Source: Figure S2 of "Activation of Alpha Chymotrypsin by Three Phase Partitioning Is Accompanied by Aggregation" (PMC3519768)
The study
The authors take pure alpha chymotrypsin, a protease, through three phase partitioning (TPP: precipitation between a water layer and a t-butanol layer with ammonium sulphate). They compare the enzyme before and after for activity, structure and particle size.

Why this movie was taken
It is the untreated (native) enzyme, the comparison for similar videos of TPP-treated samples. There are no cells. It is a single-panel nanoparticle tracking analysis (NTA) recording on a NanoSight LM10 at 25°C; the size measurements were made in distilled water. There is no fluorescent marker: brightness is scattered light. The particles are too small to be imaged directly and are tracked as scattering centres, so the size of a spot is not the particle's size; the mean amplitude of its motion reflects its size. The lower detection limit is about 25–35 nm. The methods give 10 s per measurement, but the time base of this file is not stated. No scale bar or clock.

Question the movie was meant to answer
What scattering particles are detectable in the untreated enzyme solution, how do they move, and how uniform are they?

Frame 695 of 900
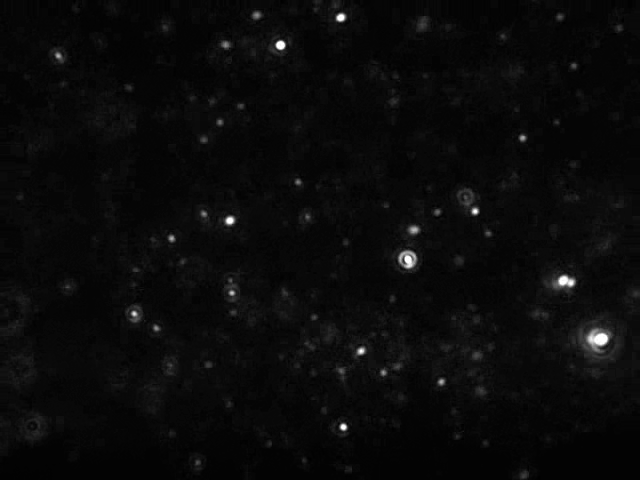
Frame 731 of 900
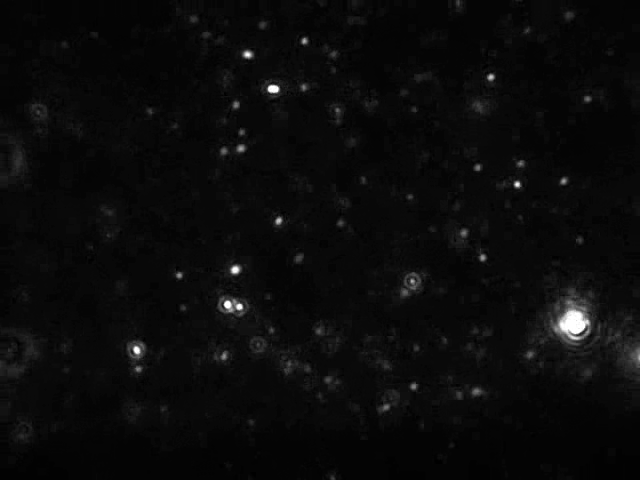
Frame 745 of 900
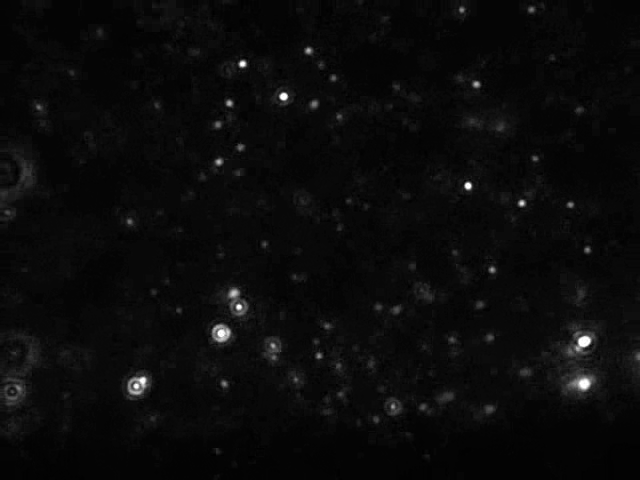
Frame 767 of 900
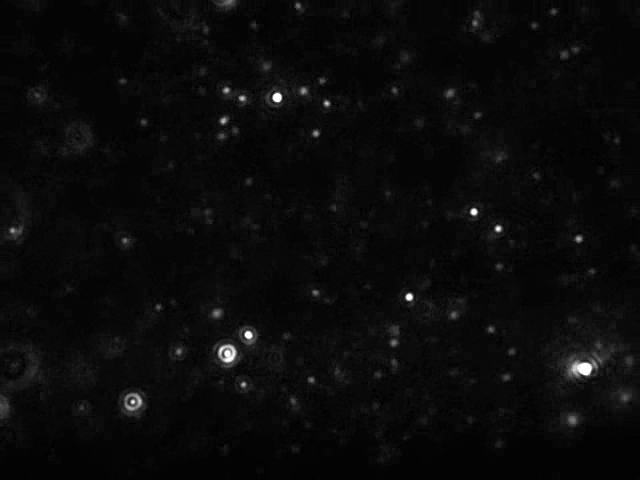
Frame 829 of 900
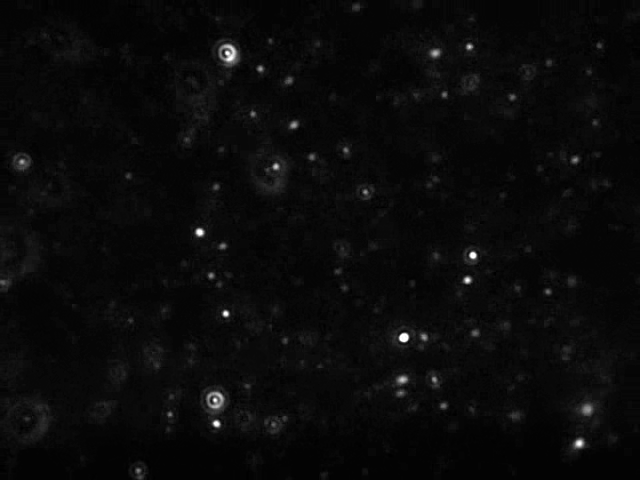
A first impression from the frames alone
A possible long-lived loose pair whose partner orbits but does not leave for about 150 frames. Seen: two scatterers touch at frames 719-731, open at 745, and a ringed particle with a compact partner is then found at 767, 770, 796, 822, 829, 847 and probably 873. The partner lies upstream, then beside, then downstream, then beside again, and finally on the other side. On the sheets the gap stays within about one to two ring diameters. My notes treated these as separate brief encounters. Inference: independent diffusers should usually spread further apart over this time, so a weak, non-rigid attraction (secondary minimum), a flexible tether or hydrodynamic coupling is possible. Chance lingering, crossing at different depths and a swap of identity between frames 745 and 767 remain serious alternatives.

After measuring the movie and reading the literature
Lingering enzyme-aggregate pair moves like free neighbours
Two light-scattering specks in an untreated enzyme solution do stay near each other in the image for about 180 frames, but their separation and motion look like those of two unconnected drifting particles, although one pair cannot rule out a very soft or long link.

What cannot be decided comes first. This is one pair, followed once, without scale, clock or depth calibration; a very soft attraction, or a tether as long as the largest gap seen, would escape my tests.

The sighting itself is real. Denser frames show the same two particles from about 713 to 895, with no break between 745 and 767. The companion is not held close: the projected gap averages 22 px and runs from 5 to 48 px. The apparent orbit is the wandering bearing that arises as one image crosses the other near 807-813 and 853-857.

The motion is compatible with two free particles. Relative mean squared displacement is 0.89-1.05 times the sum of the individual values for lags of 2-32 frames and short-lag steps are nearly uncorrelated; 36% of simulated free pairs give as low a ratio. That ratio detects only strong coupling. A separate restoring-pull test would find moderate attraction in 94-100% of runs, soft attraction in 20-43%. It leans inward here, P = 0.086, but is typical of free pairs that happened to stay close (0.48).

How unusual is the dwell? Unrelated tracks of the same movie, started 9 px apart, stay within range as long in 12.6-13.8% of draws; free walks in 17%. Against this, it is the longest of 33 automatically found close pairs. Since 24 of the 33 ended through track loss, I cannot count a true rate, only say that chance suffices. All three other movies hold longer lingering pairs (254-278 frames), with free-like ratios of 1.02-1.11, but these are treated samples with less drift, and their identities were not hand-checked.

Both particles first look alike, then one becomes a broad dim ring while the other stays compact. I infer separation in depth; ring size is a known depth measure (PMC4557086). With an assumed 30 frames/s and the published 112 nm mean, the gaps would be several micrometres, far outside a secondary minimum.

The source paper reports aggregation and Brownian motion; the text, Fig 2, Fig 3, Table 1, S8 and S9 show nothing on pairs. Chance colocalisation is a recognised trap (PMC4643199). I conclude ordinary chance proximity, about 87% likely; nothing new is left beyond this example.

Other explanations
1. Weak attraction/secondary minimum: about 3%. No significant inward radial step in any of 4 separation bins. Power of the restoring-coefficient test: 94-100% for pulls of 0.08-0.15 per kept frame, only 20-43% for 0.02-0.04. The MSD-ratio test is much weaker: 8-28% for pulls of 0.02-0.15, 64% for 0.3. So moderate attraction is argued against by the restoring test only; soft attraction is not excluded.
2. Flexible tether or loose strand: about 4%. A tether near 49 px is invisible to this test (4.6% rejection); 25 px is rejected in 67% and already exceeded. Native TEM shows a chain-like aggregate several hundred nm long (S9A), shorter than the inferred gaps.
3. Hydrodynamic coupling: about 3%. Step correlation 0.1, 0.2, 0.3, 0.5 would be detected by the ratio in 15, 38, 70, 98%. Strong coupling is unlikely; weak coupling untested.
4. Identity exchange: about 3%. Two particles remain visible at 733-799 and 817-895; overlaps at 725-731 and 799-815 leave a small chance.
5. A doublet that parted near 713-733: possible prehistory, not tested. Two spots lie close from 693; by 715-731 their gap already fluctuates from 5 to 18 px.

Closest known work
PMC4643199 (opened, passages): nearest in logic; states that genuine interactions must be separated from chance colocalisation. Same problem; differs in system (membrane receptors).
PMC10444761 (opened, passages): hydrodynamic correlation of colloid pairs in quasi-2D fluids; here dilute, 3D, and no correlation measured.
PMC4557086 (opened, passages): ring radius maps to 3D position, overlapping rings handled; supports the depth inference, but with fluorescent tracers and a calibration absent here.
PMC3519768 (source, opened): same sample, no pair analysis.
PMC3896385 (not opened, abstract seen): correlated diffusion near an interface.
Left as new: nothing beyond one more example of chance lingering.

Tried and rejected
Dropped from my first version: the statement that one such pair is 'expected' from 25-33 close approaches; track losses (24 of 33) prevent that count. Relative MSD alone rejected as decisive: low power. Lag-64 ratio of 0.73 not used for attraction: few independent windows, within free scatter at long lags. Long-lag correlations (0.60-0.65 in x at 713-799; up to 0.94 in y late) come from overlapping windows, differ between axes, and are not taken as coupling, though they go against strict independence. A main-movie 'pair' at frames 3-67 with ratio 0.02 is one large ringed particle detected twice: an artefact, though it shows the measure does respond to perfectly shared motion. Real-pair survival used only as a rough count. Matched depth control was not possible: no calibration.

